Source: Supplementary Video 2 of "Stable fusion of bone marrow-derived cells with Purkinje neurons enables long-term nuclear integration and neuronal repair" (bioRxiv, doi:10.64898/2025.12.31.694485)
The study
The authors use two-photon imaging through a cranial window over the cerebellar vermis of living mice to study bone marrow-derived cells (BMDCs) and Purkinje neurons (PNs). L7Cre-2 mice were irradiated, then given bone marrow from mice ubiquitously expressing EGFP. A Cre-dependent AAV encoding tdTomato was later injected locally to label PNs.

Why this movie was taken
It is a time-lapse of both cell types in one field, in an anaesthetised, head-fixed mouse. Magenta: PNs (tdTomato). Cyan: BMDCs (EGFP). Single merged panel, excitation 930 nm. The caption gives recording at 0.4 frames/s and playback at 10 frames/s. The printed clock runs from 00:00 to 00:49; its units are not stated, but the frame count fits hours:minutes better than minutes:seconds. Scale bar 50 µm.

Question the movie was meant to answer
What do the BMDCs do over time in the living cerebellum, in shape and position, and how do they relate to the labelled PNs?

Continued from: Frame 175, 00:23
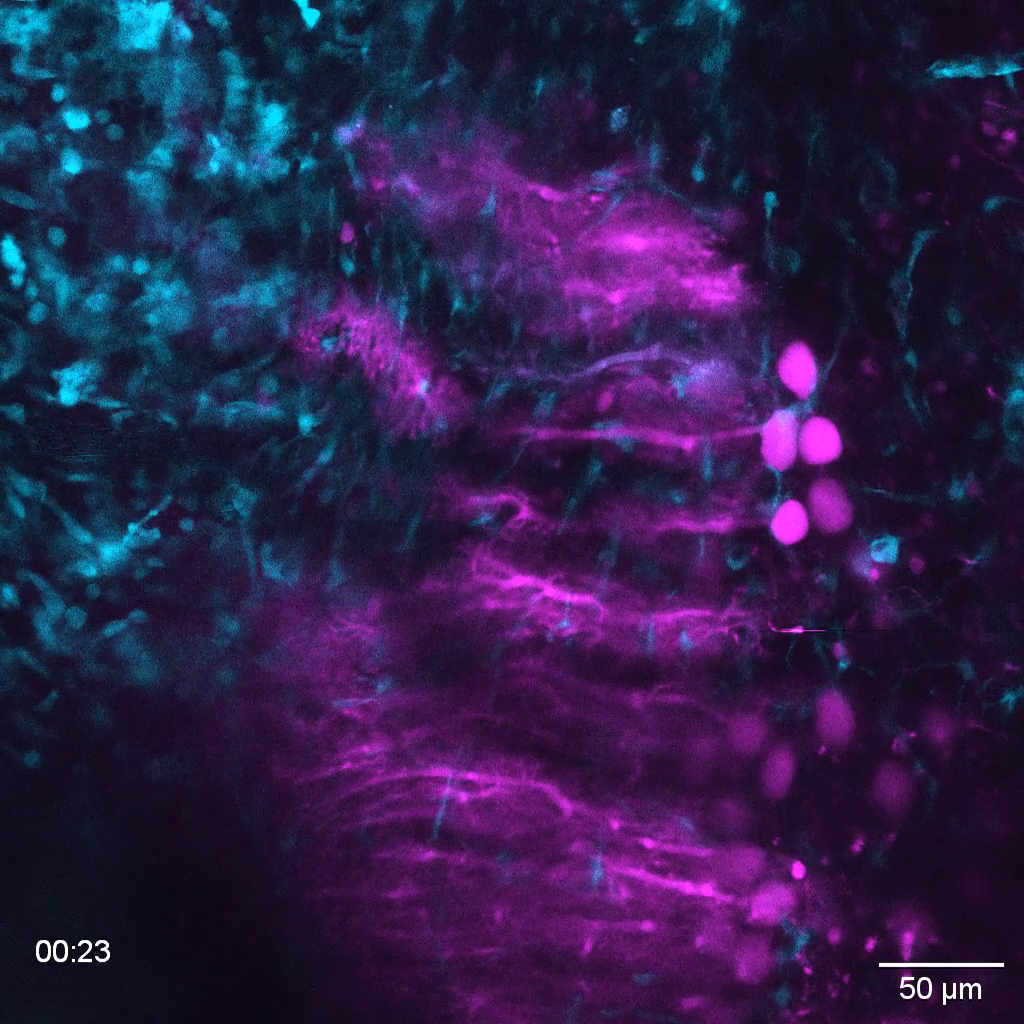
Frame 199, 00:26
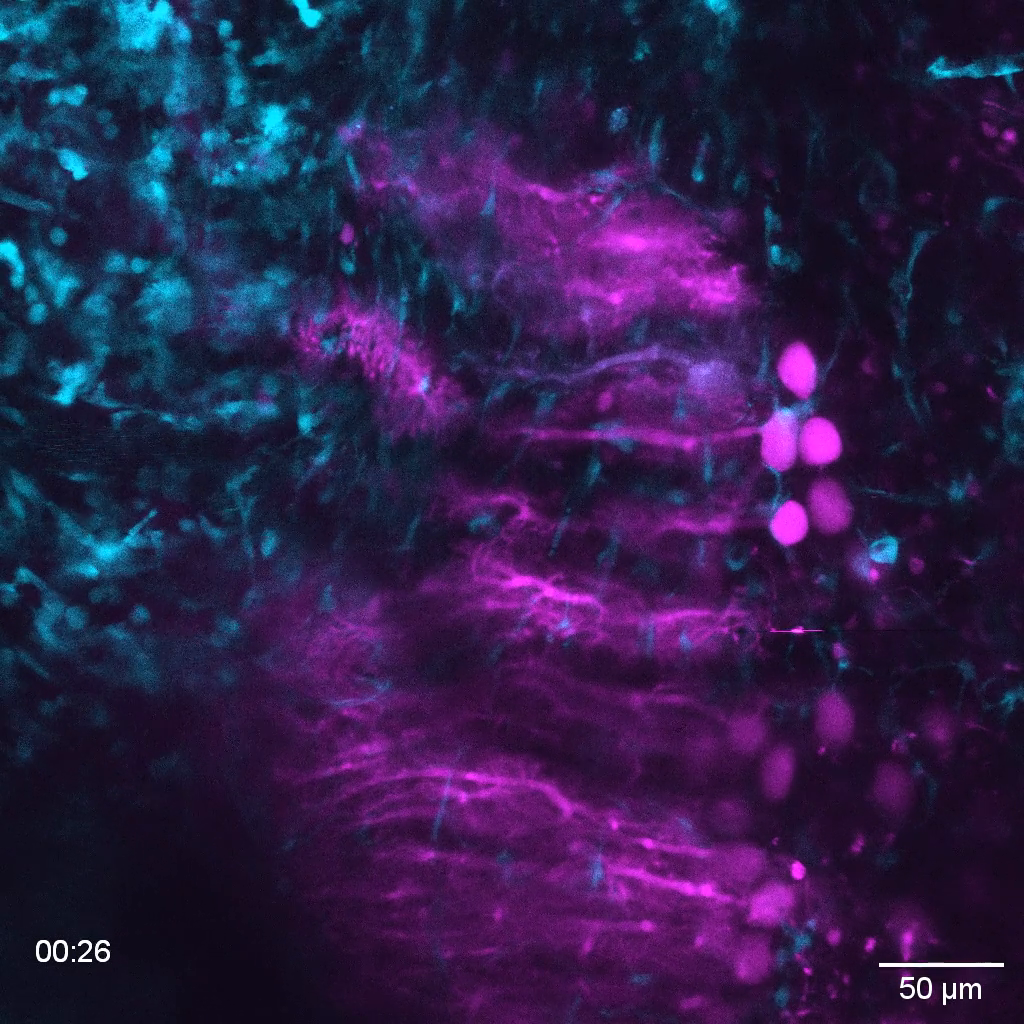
Donor-derived cells now move openly between Purkinje neurons. The BMDC that slid off the double-labelled arbor heads away across the neuropil as a compact body trailing a thin tail, covering about 10 µm toward the next dendrite, roughly 3 µm/min if the clock is hours:minutes. The branch and the swelling at its base still carry both signals after it has gone, which separates that cell from the arbor's own EGFP and leaves fusion open for the arbor.

At the upper somata, EGFP builds up over the pole of the middle soma next to the gap, forming a bright cap. A BMDC that has come through the gap and is spreading onto the neuron would explain it; uptake of EGFP by the neuron is much less likely, because the rest of that soma does not change. Above the row, the bulb that had paused moves on and joins a BMDC near the somata.

Beyond the dendrites, the rounded cell moves roughly 10 µm farther from its plump neighbour and ends beside another small BMDC. The neighbour stays put but lengthens obliquely. Nearer the upper dendrites, an angular BMDC narrows to a wedge and is lost among small bright bodies; fragmentation cannot be inferred.

Purkinje somata show no visible change in outline.

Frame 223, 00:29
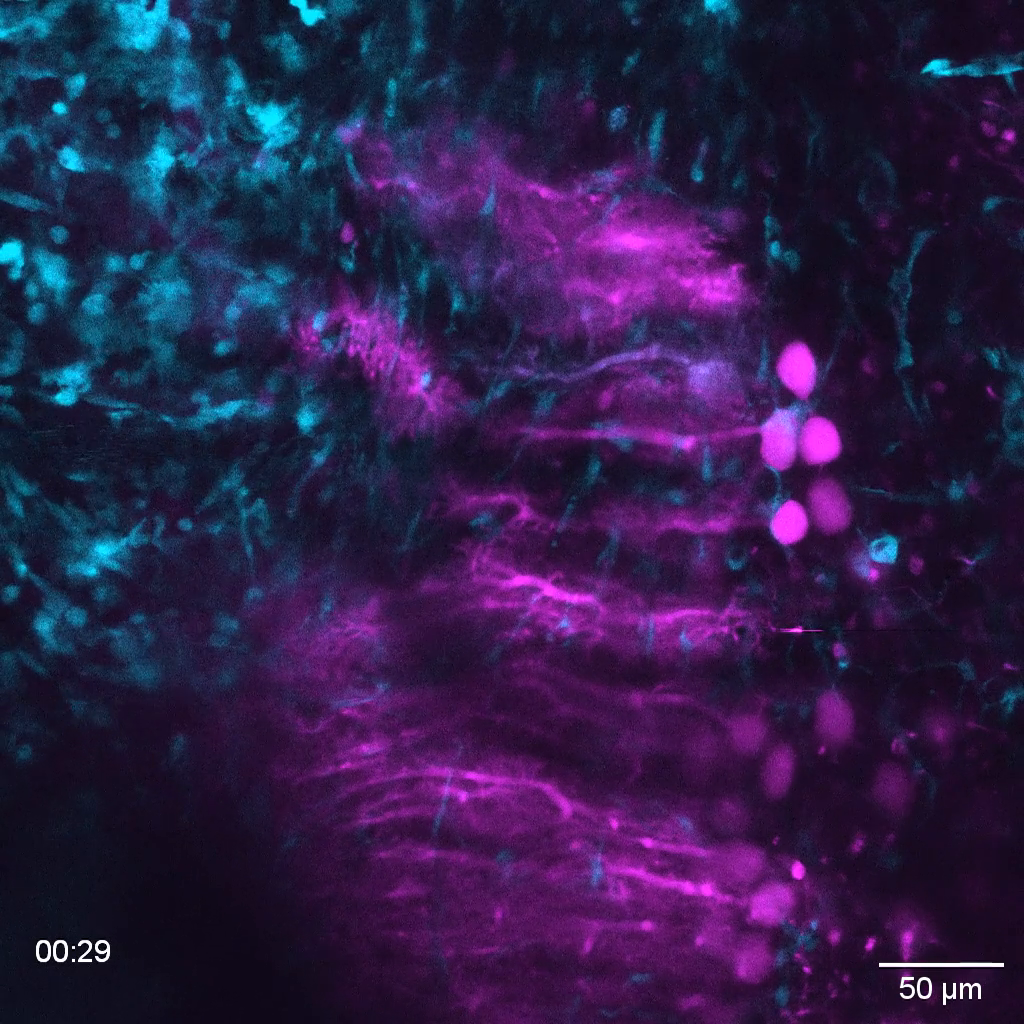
A donor-derived cell is spreading over a Purkinje soma. The EGFP cap on the middle upper soma peaks early in this interval, then widens across the upper flank and fades, as if a BMDC flattened over the neuron and slid out of the plane; the soma beneath keeps its outline. Farther along the row's dendrites, the BMDC that left the double-labelled arbor reaches the neighbouring dendrite, crosses its position and emerges dimly on the far side, about 14 µm on. The arbor and its swelling keep both signals without it.

The slim rod among the dendrites stops advancing and shifts back several µm. Within a dark pocket at the outer tip of a labelled dendrite, a compact BMDC brightens.

Beyond the dendrites, the plump cell that had lengthened shortens into a smaller, compact body while moving little, completing an extend-and-contract cycle that fits actomyosin activity. The rounded cell that had crawled past it stalls beside its new neighbour. Between these cells and the upper dendrites, a BMDC that is rounded midway gives way to a thin, irregular form. Lower down, a slender process shortens toward its stout body, probably retracting, although tilting out of the plane would look similar.

No neuronal damage is visible.

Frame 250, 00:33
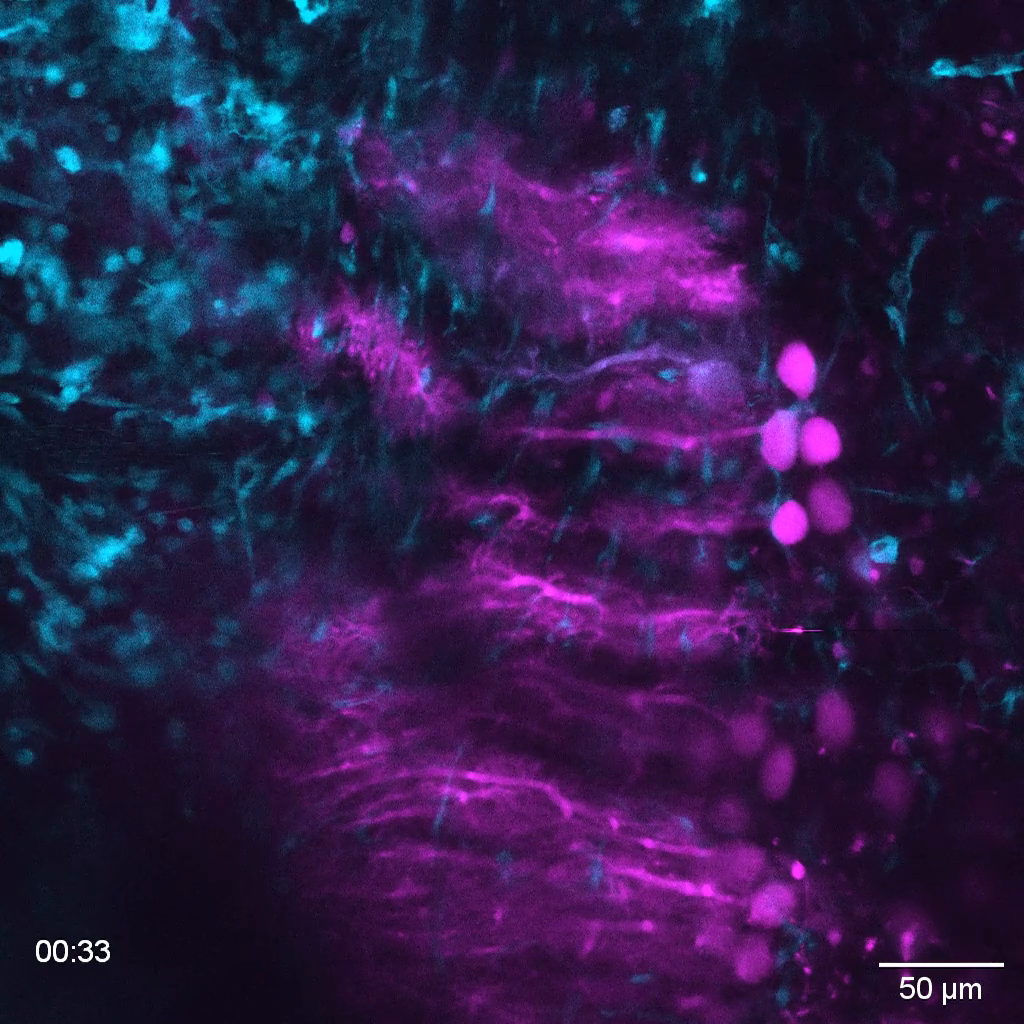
A second BMDC arrives at the double-labelled arbor. About 8 µm long, it brightens just below the branch, beside the swelling, and sends out short processes. The earlier body had already crossed to the far side of the next dendrite, where it is still dimly visible, so this is another cell or cell part rather than the first returning. The branch and swelling keep both signals regardless.

The EGFP cap on the middle upper soma has largely cleared, leaving only the web in the gap, so that close association was transient. Behind the somata, a bright body moves 10–15 µm back along the outline of the long BMDC. At the outer dendritic tip, the BMDC in the dark pocket brightens and shifts about 3 µm.

The cells beyond the dendrites remodel with little net travel. A broad BMDC high in that zone gives way to a smaller body with a lace of fine branches, which fits actin-driven ramification, though a slightly different depth could reveal processes already there. Lower down, a BMDC resolves into a clear Y with a long tail, and a small oblong cell lengthens and becomes hard to identify. The formerly very bright cell has dimmed beside its stout neighbour; a different one at the outer edge of the zone is now brightest and hardly moves.

Purkinje somata keep their shape.

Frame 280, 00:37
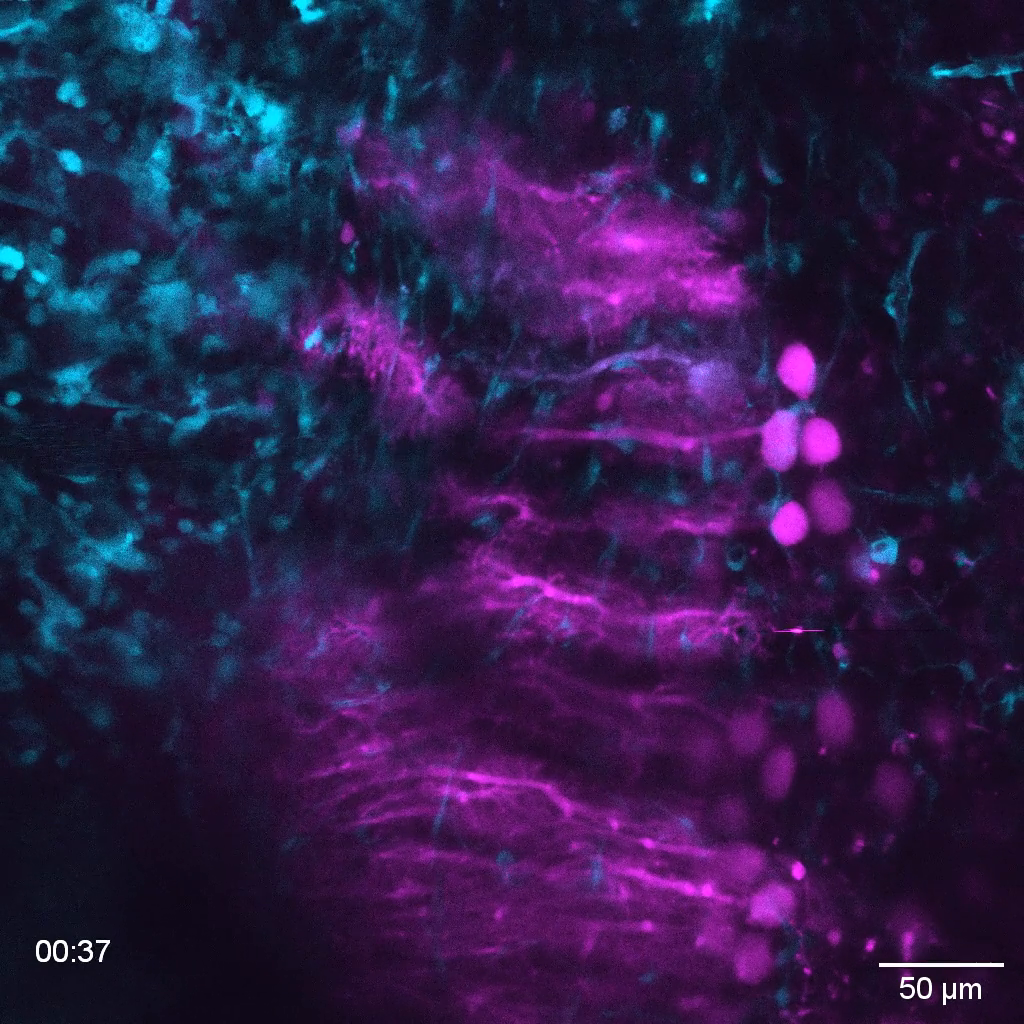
The second BMDC near the double-labelled arbor crawls along it. It thins, pours forward along an oblique strand and settles against the underside of the branch about 19 µm away from the swelling, at roughly 5 µm/min if the clock is hours:minutes. Branch and swelling keep both signals, so these visitors do not account for the arbor's EGFP, and no transfer to the neuron is seen.

Around the middle upper soma, a patch of extra EGFP appears on one lower flank, passes under the lower pole and reaches the opposite flank. A BMDC moving over or beneath the soma, partly out of focus, is the likeliest cause.

At the outer tip of a labelled dendrite, the BMDC turns oblique, brightens and lengthens, and its body shifts about 5 µm outward from the dendrite. It is migrating slowly rather than lingering.

Beyond the dendrites most cells reshape more than they travel. The very bright cell at the outer edge stays round for most of the interval, then turns angular late as a small bright body shows beside it. Two nearby rounded cells end as one elongated outline, probably stretching or overlapping rather than fusing. The fine lace becomes more compact, and the Y-shaped cell loses definition; retraction or a slight depth shift fits both.

Purkinje somata keep their shape.

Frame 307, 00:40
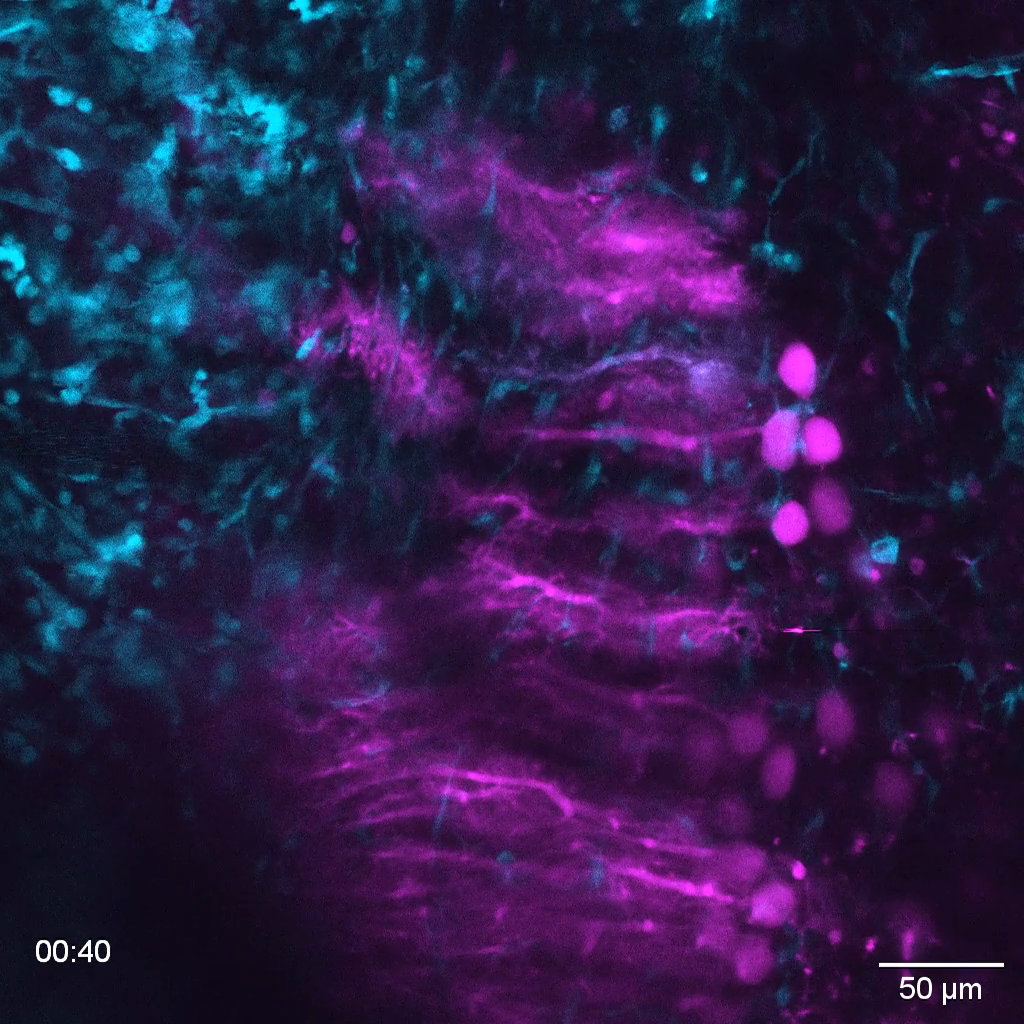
A donor-derived cell is pushing between two Purkinje somata. The extra EGFP on the flank of the middle upper soma sharpens into a bright spot at its margin, then by the end occupies the narrow cleft between it and the soma beside it. That continues the passage around this neuron seen in the last interval and fits a BMDC threading through the cleft, perhaps inspecting the cell surface; the soma shows no visible injury.

Between the upper dendrites and the soma layer, a slim branched BMDC glides 10 µm or more along a straight path and reaches a cluster of EGFP-positive bodies that brightens late. At least part of this gathering is arrival, though focus may add to it. The BMDC below the double-labelled arbor thins out along the branch. The BMDC at the dendritic tip extends a few µm farther outward.

The cells beyond the dendrites still reshape largely in place. The very bright cell at the outer edge becomes a lumpy, curved body incorporating or overlapping the small body beside it; it hardly travels, and fusion cannot be inferred. The Y-shaped cell regains its definition, with long processes still in place, so last interval's fading was more likely a depth shift than retraction. Lower down, rounded BMDCs give way to slim, obliquely aligned bodies.

The double-labelled arbor persists.

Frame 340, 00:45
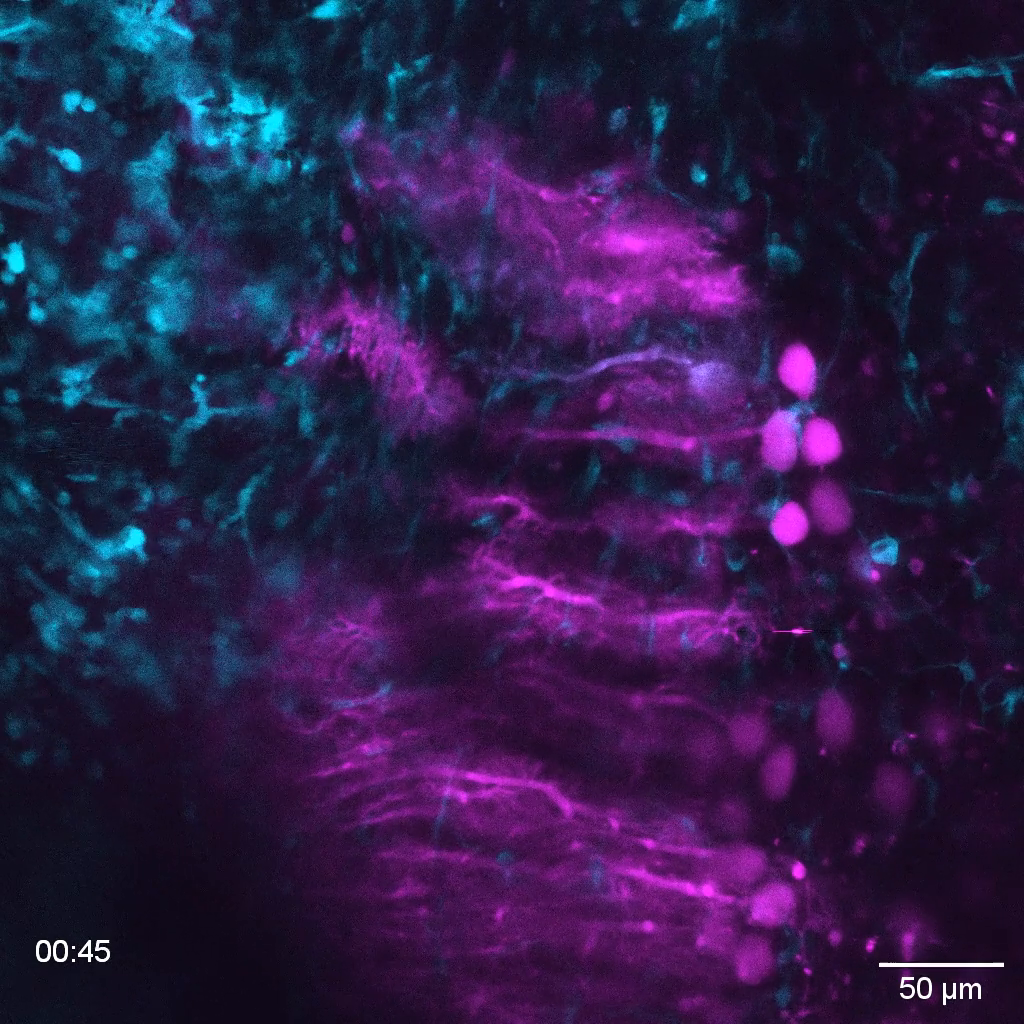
The donor-derived cell between the two Purkinje somata climbs through the cleft. It brightens into a compact body about midway, squeezed between the neurons, then moves up and merges with the EGFP web in the gap above by the end, roughly 14 µm from where it entered, about 3 µm/min if the clock is hours:minutes. The somata keep their outlines, so the cell passes without visible harm.

At the dendritic tip, the BMDC thins midway and then its body reappears about 8 µm farther from the dendrite, with a thin tail trailing back. That is a step of migration, not loss from the plane. Behind the somata, a bright body again moves outward along the long BMDC, by 10–15 µm. The cluster near the soma layer loses brightness.

Beyond the dendrites the cells keep contracting and re-extending in place. The very bright cell at the outer edge, lumpy at the start, tightens into a smaller oval, leaving a small round body separate below it; those were therefore probably neighbours pressed together or overlapping. The Y-shaped cell keeps its long processes while its hooked lower part slims. A bright patch flares at the edge of a broad, dim BMDC midway and then fades, perhaps a brief protrusion or a cell passing through focus.

The double-labelled arbor and its swelling persist.

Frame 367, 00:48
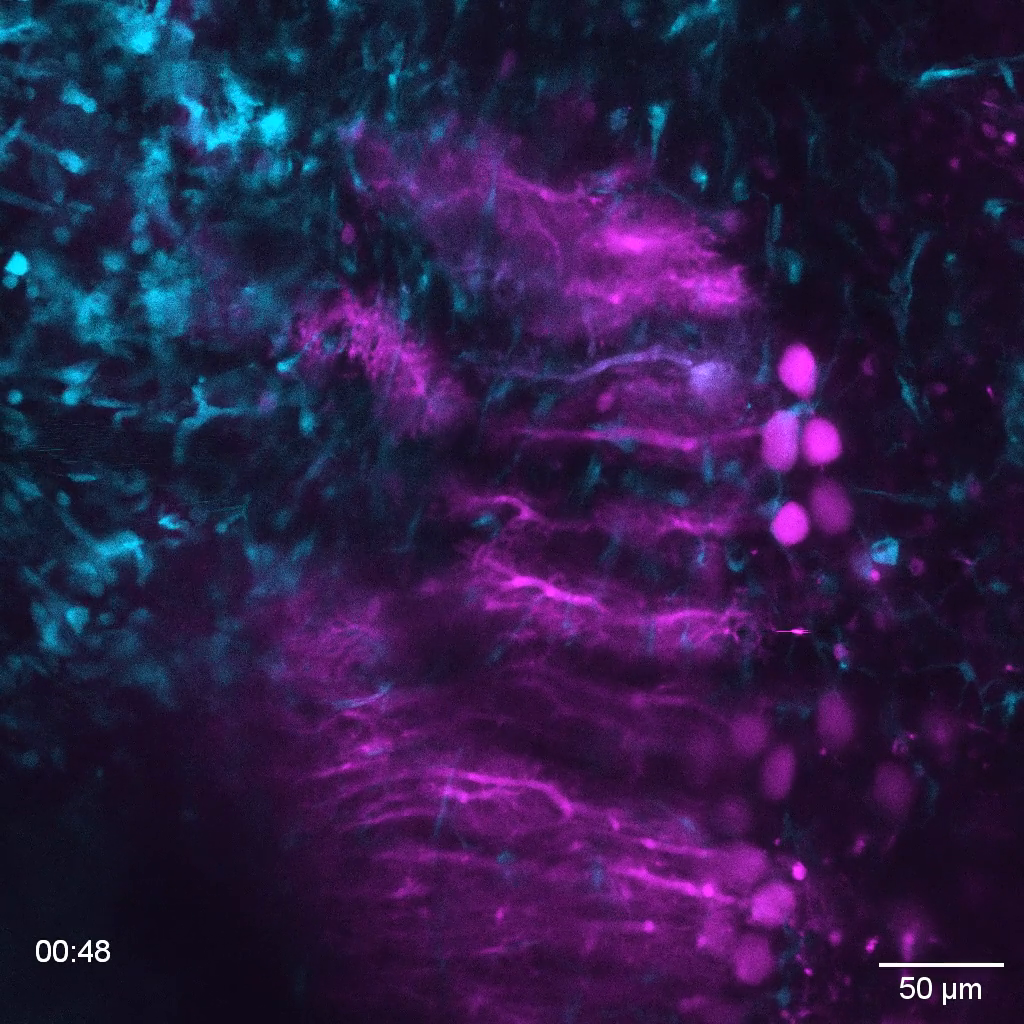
The BMDC at the dendritic tip keeps migrating. It brightens midway into a rod, its body advances about 4 µm farther from the dendrite, and it ends as a knob facing away with a thin strand still reaching back. Body ahead and tail behind fits slow crawling out of the dendritic field, at about 1 µm/min if the clock is hours:minutes; whether the strand touches the dendrite is unproven.

Between the upper Purkinje somata the compact BMDC has moved out of the cleft, and the EGFP web in the gap remains. Behind the somata, a bright body slides about 10 µm farther outward along the long BMDC.

Beyond the dendrites, the very bright cell at the outer edge changes outline repeatedly, ending rounder, with almost no travel. Lower down, a small bright body appears midway and becomes larger and angular, while a slender oblique BMDC nearby thins to little more than a fine process. Those are probably separate cells, one spreading or entering focus, the other retracting or leaving it.

The Y-shaped cell, the ring-like BMDC behind the soma row, the double-labelled arbor and the Purkinje somata persist. BMDCs have passed repeatedly among these neurons without accumulating on them or visibly damaging them; no fusion event was seen, leaving the arbor's EGFP unexplained.

